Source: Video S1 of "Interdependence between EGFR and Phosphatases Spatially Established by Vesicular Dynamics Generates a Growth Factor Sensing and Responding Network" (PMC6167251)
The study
The authors use live-cell imaging of MCF7 human breast cancer cells to ask how the location and trafficking of the receptor EGFR relate to its phosphorylation and to the phosphatases that act on it.

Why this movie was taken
It is part of the basic description of receptor and ligand distribution under sustained stimulation. Serum-starved MCF7 cells, transfected with EGFR-mCitrine (also PTB-mCherry and cCbl-BFP, not shown), receive 200 ng/mL fluorescent EGF-Alexa647, which is left in the medium. Left: EGFR-mCitrine (all receptor), inverted grey, darker means more signal. Middle: EGF-Alexa647 (ligand), inverted grey. Right: overlay, EGFR magenta, EGF green; where both are strong it tends to white. Confocal, one frame per minute; the printed clock runs from -2 to 122 min, with zero presumably at EGF addition. Scale bar 10 µm.

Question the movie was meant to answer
Where in the cell are EGFR and EGF, and does the distribution of either change over about two hours with EGF continuously present?

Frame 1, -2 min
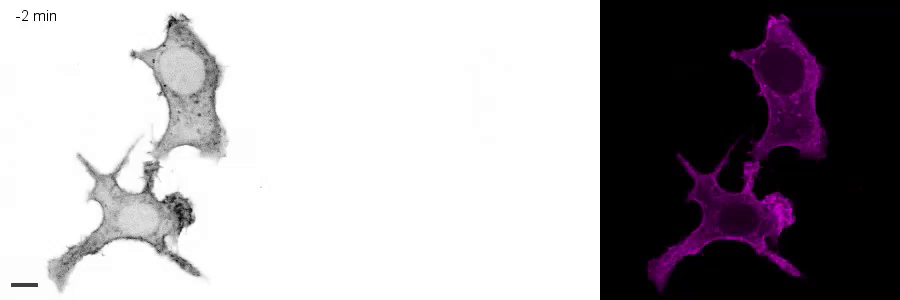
Two serum-starved MCF7 cells are at rest before stimulation, holding EGFR ready for a ligand that has not yet arrived: the EGF-Alexa647 channel is empty, and EGFR-mCitrine traces the cell margins, thin protrusions and a strongly labelled, folded lobe on the lower cell. That lobe is probably rich in receptor because ruffled membrane packs more surface into the optical section. EGFR also lies across the cell bodies but is low in the nuclei. This diffuse pool probably combines receptor in the ER and Golgi, small vesicles and out-of-focus membrane, since an overexpressed receptor is continually being synthesised. A few puncta, clearest in the upper cell, are probably endosomes; in other work, unliganded EGFR is slowly internalised and recycled, which keeps most of it at the surface.

EGF binding normally stabilises EGFR dimers, whose kinase domains phosphorylate each other's tails. Phosphotyrosines recruit adaptors and the ubiquitin ligase Cbl, and ubiquitinated receptor is drawn through early and late endosomes to lysosomes, while phosphatases oppose phosphorylation along the way. At 200 ng/mL, sustained EGF should be near saturating, so the test is whether the surface pool is drained inward or replenished. mCitrine reports receptor location, not phosphorylation.

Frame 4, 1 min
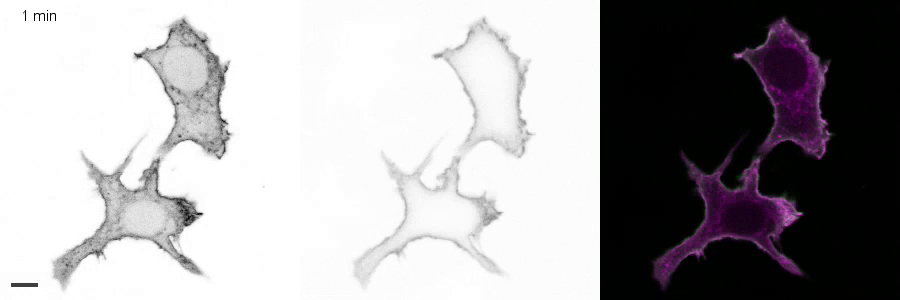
EGF has reached the cells and bound EGFR at the surface within about a minute. Ligand now outlines both cells, including the thin protrusions and the folded lobe, and coincides with receptor along the margins. Inside the cells EGF is barely above the level of the faint free ligand in the medium, and relative to receptor it is well under half as strong in the cytoplasm as at the margin. The receptor spread through the cell bodies and in puncta is therefore mostly beyond the ligand's reach, supporting the earlier reading of it as an intracellular pool. EGF labelling of the lobe fits exposed, folded plasma membrane.

Binding precedes any resolvable uptake: EGFR still marks the edges, with no wave of ligand-filled vesicles. Dimerisation and phosphorylation have probably begun, but neither is reported here.

The upper cell's margin shows sharper small ruffles, and the lobe has become more pointed. EGF can drive ruffling through Rac and actin, but both regions were already remodelling before ligand appeared, so that link is uncertain.

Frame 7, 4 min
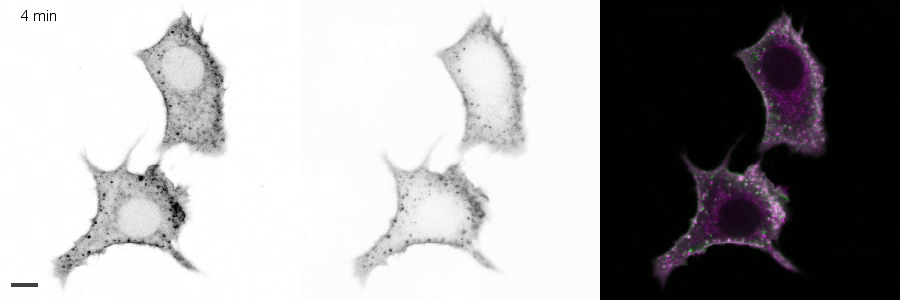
Both cells are now internalising ligand-bound EGFR. Ligand was still confined to surface membrane at 2 min, then entered puncta just inside the margins at 3 min. By 4 min many vesicles carry EGF and EGFR together, clustered along the edges and in the lobe. These are probably early endosomes fed by clathrin-coated pits and, at this saturating dose, clathrin-independent routes too. Concentrating receptor from a thin membrane into small vesicles explains why they stand out while the margin outline becomes weaker and patchier. Surface receptor nonetheless remains. Most resolvable EGF vesicles are still peripheral, but a diffuse EGF signal is rising across the cell bodies, probably from vesicles too small to resolve and labelled membrane above and below the section. The diffuse receptor can therefore no longer be assumed free of ligand.

Ruffling peaked at 2–3 min, with looped folds and rounded protrusions on both cells. The lower cell then filled the gap between its upper protrusion and the lobe with a spreading, ruffled edge. This timing makes EGF-driven Rac and actin activity more likely, and closing ruffles may add macropinocytic uptake.

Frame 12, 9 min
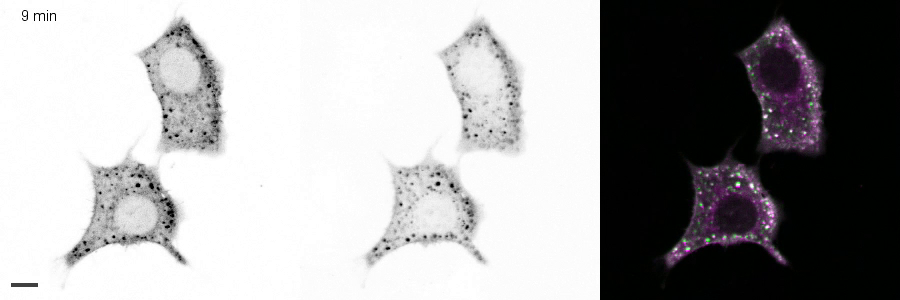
Both cells are now concentrating internalised EGFR and EGF into larger endosomes. The many small peripheral puncta of 4 min gave way, gradually from about 6 min, to bigger, stronger spots carrying both labels, while the ligand outline at the margins faded. Homotypic fusion of early endosomes, which in other cells depends on Rab5 and EEA1, probably combines with continued delivery from the surface. Some vesicles have moved deeper into the cytoplasm, probably along microtubules, but most remain scattered or near the edge, with no juxtanuclear cluster yet. Spots that seem to carry only EGF may partly be vesicles that moved between channel exposures.

Uptake is incomplete: weak surface label persists. Diffuse EGF in the cytoplasm now reaches nearly the same level relative to receptor as at the margins, so unresolved small vesicles probably hold much of it, and a ligand-free biosynthetic pool cannot be separated from them.

Ruffling has subsided. The lower cell's lobe flattened into a smoother edge by 8–9 min, with large endosomes lined up beneath it; some could be macropinosomes. Spreading has turned to retraction in this cell: it lets go of the fine processes that linked it to its neighbour, its tail narrows, and its area falls about 13% from 4 to 9 min while the upper cell keeps its size. A brief burst followed by withdrawal fits an acute EGF response, though spontaneous motility is not excluded.

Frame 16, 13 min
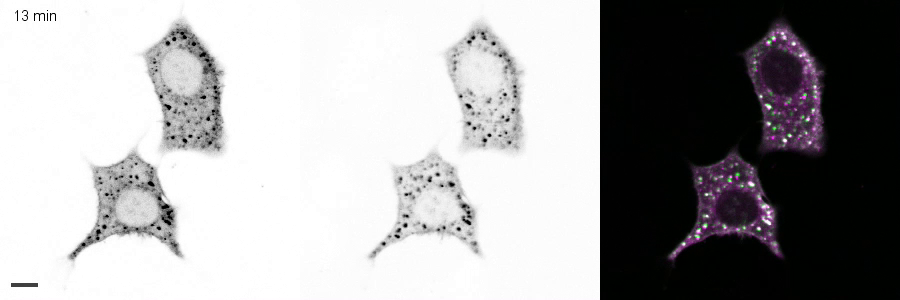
Both cells continue to consolidate internalised EGFR and EGF, and the endosomes are now moving from the edge into the cytoplasm. In the lower cell, strong double-labelled spots increasingly fill the region between the nucleus and the upper margin; the upper cell gains larger ones below its nucleus. Individual endosomes shift noticeably from minute to minute, fitting microtubule-based transport with dynein probably giving a net inward bias. Fusion could explain their growth, though no single merger can be followed securely at this interval. Side-by-side receptor and ligand spots in the overlay support motion between exposures rather than separation of EGF from EGFR.

Redistribution remains uneven: the lower cell keeps a dense endosome group beneath its former lobe, and neither cell has a single juxtanuclear cluster. Ligand outlines the margins only faintly although EGF remains in the medium, suggesting that uptake still outpaces receptor return. Diffuse EGFR persists between the spots, with some diffuse EGF alongside it.

The lower cell's upper margin briefly ruffles around 10 min, then settles. The whole cell keeps contracting: by 13 min it covers about three-quarters of its 4-min area, as its tail and shorter leg narrow. Actomyosin tension with weakening adhesion is probable, and the narrowing could itself crowd endosomes toward the nucleus.

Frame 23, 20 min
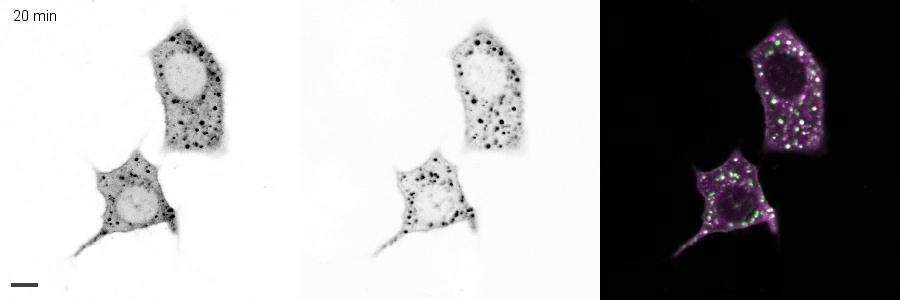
Both cells continue to pool ligand-bound EGFR into endosomes, more by rearranging those already formed than by a new wave of uptake. In the upper cell, EGF spots grow stronger, rounder and better separated below the nucleus without becoming more numerous, fitting continued fusion. In the lower cell, endosomes leave the long tail, which is nearly cleared of large spots by 20 min. The dense group beneath its former lobe thins, while others gather loosely above the nucleus. This supports net inward transport, but neither cell has a compact juxtanuclear cluster.

The lower cell's contraction continues: its shorter leg draws in, the tail thins, its sides bow inward, and by 20 min it covers little more than half its 4-min area. The upper cell barely shrinks, so this is not a general loss of focus. A cell that rounds up thickens, which probably explains why its nucleus contrasts less with the cytoplasm and why faint EGF spots, lying above or below, show over it.

Ligand remains scarce at the margins, whereas diffuse EGFR persists, so surface replenishment is not yet evident.

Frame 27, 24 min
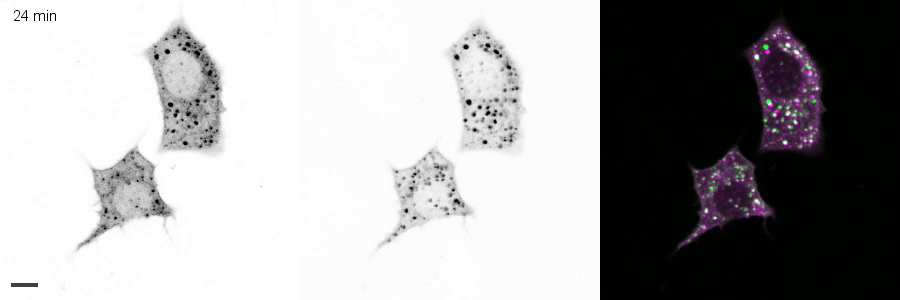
Both cells keep sorting a mostly internalised EGFR–EGF pool, now along different lines. In the upper cell, large double-labelled endosomes gather below the nucleus and become sparser toward the lower edge, fitting dynein-driven inward movement and fusion. In the lower cell, EGF and EGFR spots, mainly above the nucleus, both become smaller and weaker without increasing in number. Because the two labels weaken nearly together, movement of endosomes out of a thickening cell's optical section or a focus change is the simplest explanation; fission could contribute, but selective loss of receptor is not yet evident. EGF spots now also show over both nuclei, as expected for endosomes above or below them.

The lower cell's shorter leg draws in to a thin fibre, and the dense endosome group at its base disperses. Its tail broadens at the base and again contains small EGF spots, so the clearance noted at 20 min was not lasting. Contraction is slowing. Margins regain little ligand, giving no sign of surface replenishment.

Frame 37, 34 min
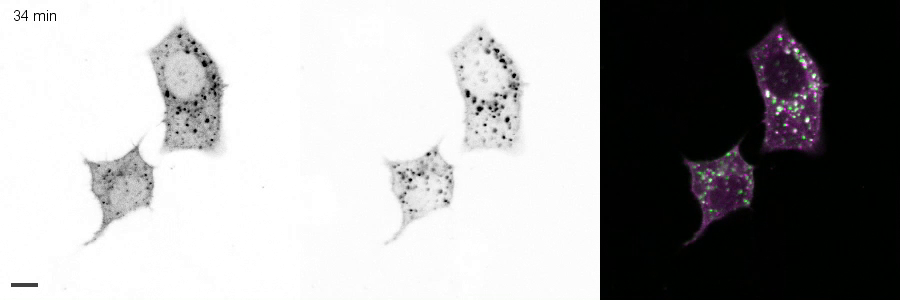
The upper cell is now gathering its EGFR–EGF endosomes beside the nucleus. From about 29 min, and most clearly at 32–34 min, large double-labelled spots crowd under the lower nuclear edge while the cytoplasm toward the lower margin thins out. A string persists along the nucleus's outer flank, so this is a perinuclear band rather than one compact cluster. Dynein-driven transport probably accounts for it, as endosomes mature from early to late.

In the lower cell, receptor and ligand signals diverge: EGFR spots become smaller and fainter while EGF spots weaken less, so receptor relative to ligand in these endosomes is about a quarter lower by 32–34 min than at 16–18 min. The upper cell's ratio falls only about half as much. Focus loss or bleaching shared by both cells would not produce that difference, so acid dimming of mCitrine, early receptor degradation or EGFR recycling without EGF are more likely. Alexa647 can outlast degraded EGF, so its signal does not prove intact ligand.

The lower cell's shorter leg finishes retracting by 34 min, and the cell is now less than half its 4-min area. Small ruffles nevertheless appear on its upper margin at 32–33 min, the first protrusion there since contraction began to dominate, and the upper cell ruffles slightly on its outer flank. Neither margin regains a clear ligand outline, and diffuse EGFR persists.

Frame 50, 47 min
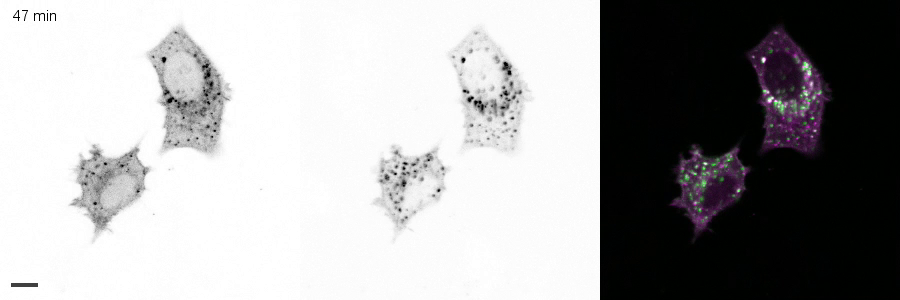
The lower cell is remodelling its edge again while both cells keep most of their resolvable EGF–EGFR in endosomes. The small ruffles first seen at 32–33 min strengthen from 36 min into sheets and spikes along the upper margin, and by 43–47 min spread to the side opposite the nucleus. From 45 min the tail's base widens into ruffles, so its thin part shortens although the tip hardly moves. Contraction has ended and the cell is regaining area. The nucleus lies off-centre and endosomes fill the cytoplasm facing the ruffling side, suggesting a shift in polarity. Renewed Rac–actin activity is probable, but a link to EGF is less certain than in the early burst. The ruffles carry EGFR and faint EGF, so some surface receptor still binds ligand.

In the upper cell, double-labelled endosomes tighten into a crescent along the nucleus's lower edge and outer flank, beside which small spikes come and go. Mostly smaller spots remain toward the lower margin, perhaps including newer uptake.

In the lower cell, the divergence deepens: receptor relative to ligand in its endosomes is about a third below its 16–18 min level, while the upper cell's changes little. Acid dimming, receptor degradation or sorting remain possible; diffuse EGFR persists.

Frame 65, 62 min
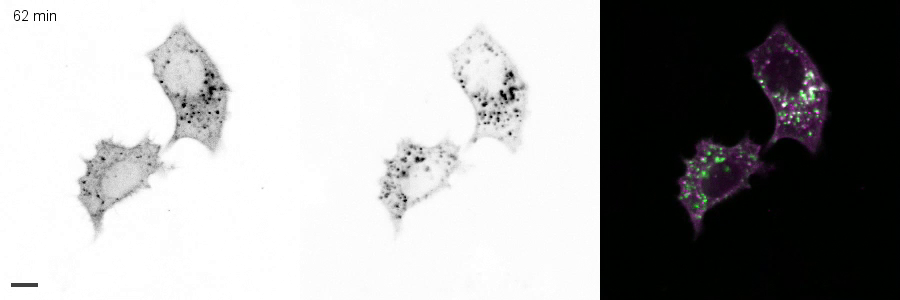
The two cells are closing the gap between them while most EGF–EGFR stays in endosomes. The lower cell pushes a ruffled corner toward its neighbour from about 57 min, then throws a broad ruffle from its upper margin at 60 min. By 62 min its corner meets or nearly meets the upper cell, whose facing corner has drawn to a point as the adjoining side bows inward. Rac–actin protrusion followed by tension across a new adhesion is plausible, but the frames do not show a junction.

In the upper cell, the perinuclear crescent loosens: double-labelled endosomes concentrate below the nucleus and at its lower outer flank, so the gathering was not a fixed endpoint. Ruffles on that flank at 52–54 min carry receptor and faint ligand, showing some surface EGFR remains.

In the lower cell, endosomes shift mainly to the side away from the contact. EGF still outshines EGFR there, consistent with continuing acid dimming, degradation or sorting, while neither margin regains a strong ligand outline.

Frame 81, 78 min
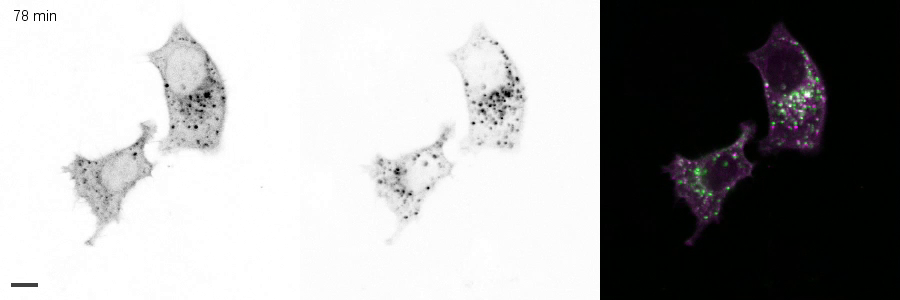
The two cells break their brief contact and spread separately, while their EGF–EGFR remains mainly endosomal. A thin bridge persists to 67 min, but a gap has opened by 70 min, so no lasting junction formed. The upper cell's facing side stays bowed at first and straightens only by 75–78 min, as a thin sheet fills out its lower corner. That delay suggests renewed protrusion and spreading more than elastic recoil from released tension. The lower cell redirects a ruffle-tipped arm alongside its neighbour and ruffles on its far side, briefly enclosing a round space at 73 min; its tail ruffles, then thins again.

In the upper cell, double-labelled endosomes regather below the nucleus, with others along its outer flank, supporting reversible, probably microtubule-based positioning. In the lower cell, strong EGF spots become fewer by 78 min and EGFR spots stay mostly small. Continued degradation or cargo loss is plausible, though vesicles leaving focus could contribute.

Ruffles and thin edges carry receptor, but their EGF relative to that receptor has fallen to little more than half of its 6–9 min level although the medium still shows faint ligand. The edge therefore keeps receptor without a restored ligand outline, perhaps through recycled or newly made EGFR that is poorly occupied. Diffuse EGFR persists in the cell bodies.

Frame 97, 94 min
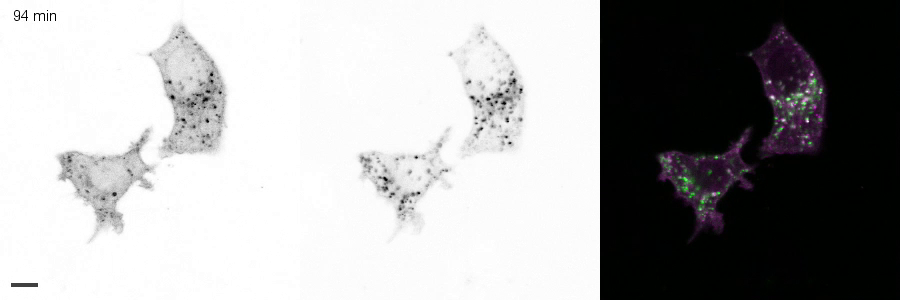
The lower cell is becoming multipolar while both cells keep most EGF–EGFR in endosomes. Its far corner ruffles repeatedly, its arm beside the neighbour thins to a slender process, and from 89 min the tail broadens into ruffles as small projections form on the neighbour-facing side. Competing Rac–actin fronts, rather than one stable polarity, are probable. These ruffles still carry receptor and only faint ligand, so a small surface pool persists.

In this cell, EGF endosomes redistribute along the side from the far corner into the tail base. Strong EGF spots are again numerous, so their decline by 78 min was more likely movement or focus than lasting loss of ligand signal. EGFR spots remain comparatively weak, apart from a few.

The upper cell's facing side bows inward again from about 86 min, probably under renewed tension. Its double-labelled endosomes crowd beneath the nucleus around 86–91 min, then loosen; spots over a less distinct nucleus at 94 min may reflect a focus or height change. Neither margin regains a strong ligand outline.

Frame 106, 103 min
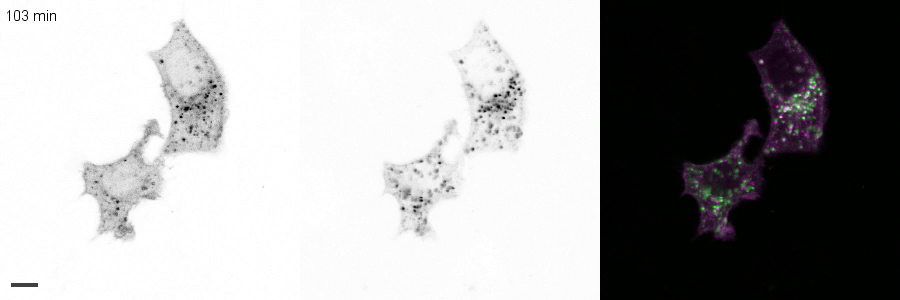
The lower cell is resolving its competing protrusions in favour of the side facing its neighbour. Its far corner loses ruffles and draws in, while the small neighbour-facing projections, still separate at 98 min, merge into a broad sheet by 100 min. The cell body shifts that way, and by 103 min the sheet touches or nearly touches the upper cell's corner. Local Rac–actin protrusion with contraction of the opposite side is probable, but the frames show no junction. The tail and arm tip still ruffle, so polarity is incomplete.

This cell's endosomes reposition too: the far-corner group disperses around the nucleus and into the tail, and some enter the new sheet. A few EGFR spots there look hollow at 103 min, perhaps receptor on the limiting membrane of enlarged endosomes or macropinosomes.

In the upper cell, double-labelled endosomes regather beneath a nucleus that is distinct again, supporting the focus or height change suspected at 94 min. Surface ligand stays faint, and diffuse EGFR persists.

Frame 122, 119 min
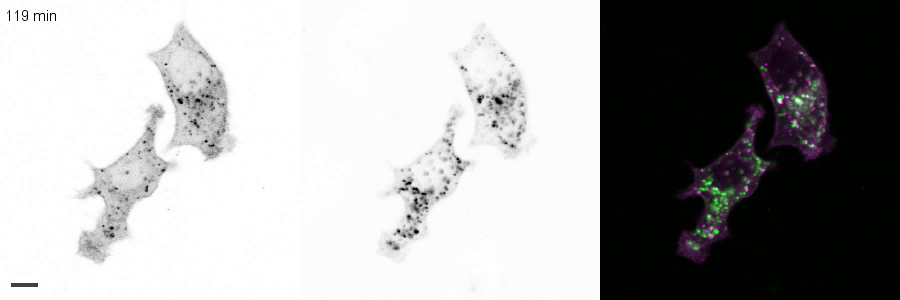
The lower cell elongates along its arm–tail axis while both cells hold most resolvable EGF–EGFR in endosomes. Its neighbour-facing sheet overlaps or abuts the upper cell's corner at 106–108 min and sends a ruffle past it until about 113 min; the ruffle then dwindles and a clear gap reopens by about 118 min, so the 103 min reading that this side was winning was premature. The tail instead sends out a slender process at 106 min; two ruffling tips there merge into one broad front by 114 min, probably through Rac–actin protrusion.

Behind this front a large hollow vesicle appears at 116–118 min, about 2 µm across, with EGFR around its rim and no strong EGF inside; smaller hollow or dense EGFR spots lie beside it. Size, position and timing make a macropinosome closed from the ruffle probable, since in A431 cells EGF-driven ruffles close into such vesicles [PMC9012786]. By 119 min the large ring is gone, having shrunk, moved or left focus, while the smaller spots remain at the tail's base. Macropinocytosis would offer a late route for surface receptor to enter.

Strong EGF spots gather from below the nucleus into the tail by 114–119 min, probably along microtubules, and some enter the base of the front. Elsewhere EGFR spots remain weaker.

The upper cell ruffles at its lower outer corner from about 110 min, with endosomes concentrated beneath the nucleus. Near two hours, ruffles carry receptor but only faint ligand; diffuse EGFR persists.

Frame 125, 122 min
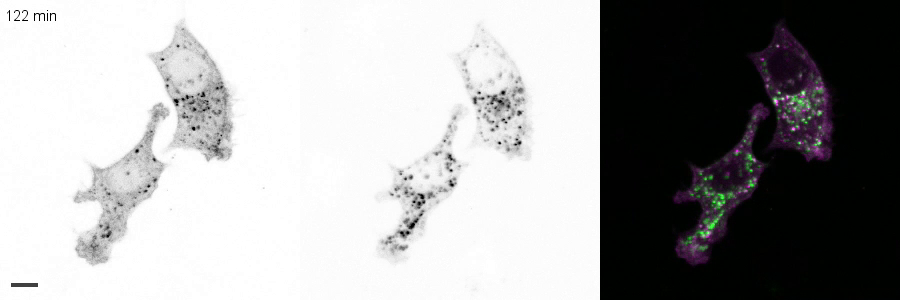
Both cells end the two hours in the same state, with most resolvable EGF–EGFR in endosomes and the surface only faintly labelled with ligand. In the lower cell, endosomes shift along the tail, and by 122 min several line up in a row from the nucleus toward its front. This fits transport along microtubule bundles, though narrow geometry could also align them. More reach the base of the front, which keeps ruffling with little advance. In the upper cell, spikes and small ruffles come and go on the outer flank, while double-labelled endosomes draw up under the nuclear edge.

Overall, ligand-bound receptor moved inward within about ten minutes and was then repositioned repeatedly. The thin edges still hold EGFR, but carry only about half as much EGF per receptor signal as at 6–9 min. Uptake of occupied receptor alone would not explain that; poorly occupied receptor reaching the edge is one possibility, and turnover and occupancy were not measured directly. Diffuse EGFR persists but has dimmed: mean receptor signal in both cells is roughly a quarter or more below its early peak, from degradation, bleaching or both. In the lower cell's endosomes, receptor relative to ligand is now about half its 16–18 min level, against a smaller fall in the upper cell, which still cannot distinguish acid dimming, degradation or sorting.

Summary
Before stimulation, these MCF7 cells hold EGFR along their margins and protrusions, plus a diffuse pool and a few puncta inside. EGF-Alexa647 outlines both cells by 1 min and enters puncta beneath the margins at 3 min. By 4 min many vesicles carry receptor and ligand together. From about 6 to 13 min these give way to larger endosomes, probably through fusion and continued delivery, while the margins lose much of their ligand. From about 20 min the cells mainly reposition internalised cargo. The upper cell's endosomes gather tightly beside its nucleus at about 34–54 min, loosen by 62–66 min, and partly regather later. The lower cell's endosomes shift with its changing shape and extend along its tail by 119–122 min. Ruffling peaks at 2–3 min. The lower cell then contracts from about 5–6 min to less than half its area by 32–36 min, resumes ruffling at 32–33 min and spreads again; a 2 µm hollow EGFR vesicle, probably a macropinosome, forms behind its front at 116–118 min. In other work, Cbl-mediated ubiquitination sends liganded EGFR toward lysosomes while unliganded receptor recycles to the surface [PMC4716840]. The movie reports neither phosphorylation nor degradation.

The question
Yes: both distributions change, early and lastingly. EGFR starts at the plasma membrane with some inside (-2 min). EGF binds at the surface (1 min), enters vesicles with EGFR (3–4 min), and its strongest signal lies in endosomes by 9–13 min, where it stays at 34, 94 and 122 min although the endosomes keep moving. EGFR also retains a diffuse pool and an edge signal. The diffuse pool is not clearly ligand-free, since diffuse EGF accompanies it from 2–4 min. At thin edges, EGF relative to EGFR halves between 6–9 and 122 min, and no strongly liganded margin returns despite continuous EGF. The movie answers clearly for location in these two cells. It answers only partly for trafficking, because static pools cannot separate retention, recycling, degradation and fresh uptake, and compartments carry no markers.

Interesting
1. Receptor and ligand signals diverge in the lower cell's endosomes: EGFR relative to EGF falls by about a quarter by 32–34 min and to about half later, while the upper cell's falls much less through 119 min. This could mean faster acidification, receptor loss or sorting. The divergence is fairly sure; its cause is not, but bleaching is an unlikely main cause because both cells share the field. An acid-resistant EGFR tag, Rab7 or LAMP1 markers and bafilomycin would help.

2. Ruffling comes as a brief early burst, then recurs after about 32 min while endosomes hold most resolvable ligand. In the companion movie, cells given only a 5-min EGF pulse also ruffle from about 27–33 min, and one shrinks first, so continuous ligand is not required. Residual endosomal signalling might sustain it, but spontaneous motility is equally possible, since the lower cell had a ruffled lobe before EGF. Vehicle controls, a Rac biosensor and late EGFR kinase inhibition would test this.

3. Late ruffles keep receptor but little ligand although free EGF in the medium does not visibly fall. Poorly occupied, recycled or newly made EGFR may be reaching the edge; underlying cytoplasm, reduced EGF binding or fading of the dye are alternatives. The falling ratio is fairly sure, its meaning speculative. Surface-only EGFR labelling, a fresh EGF pulse of another colour at 100 min and cycloheximide would test it.

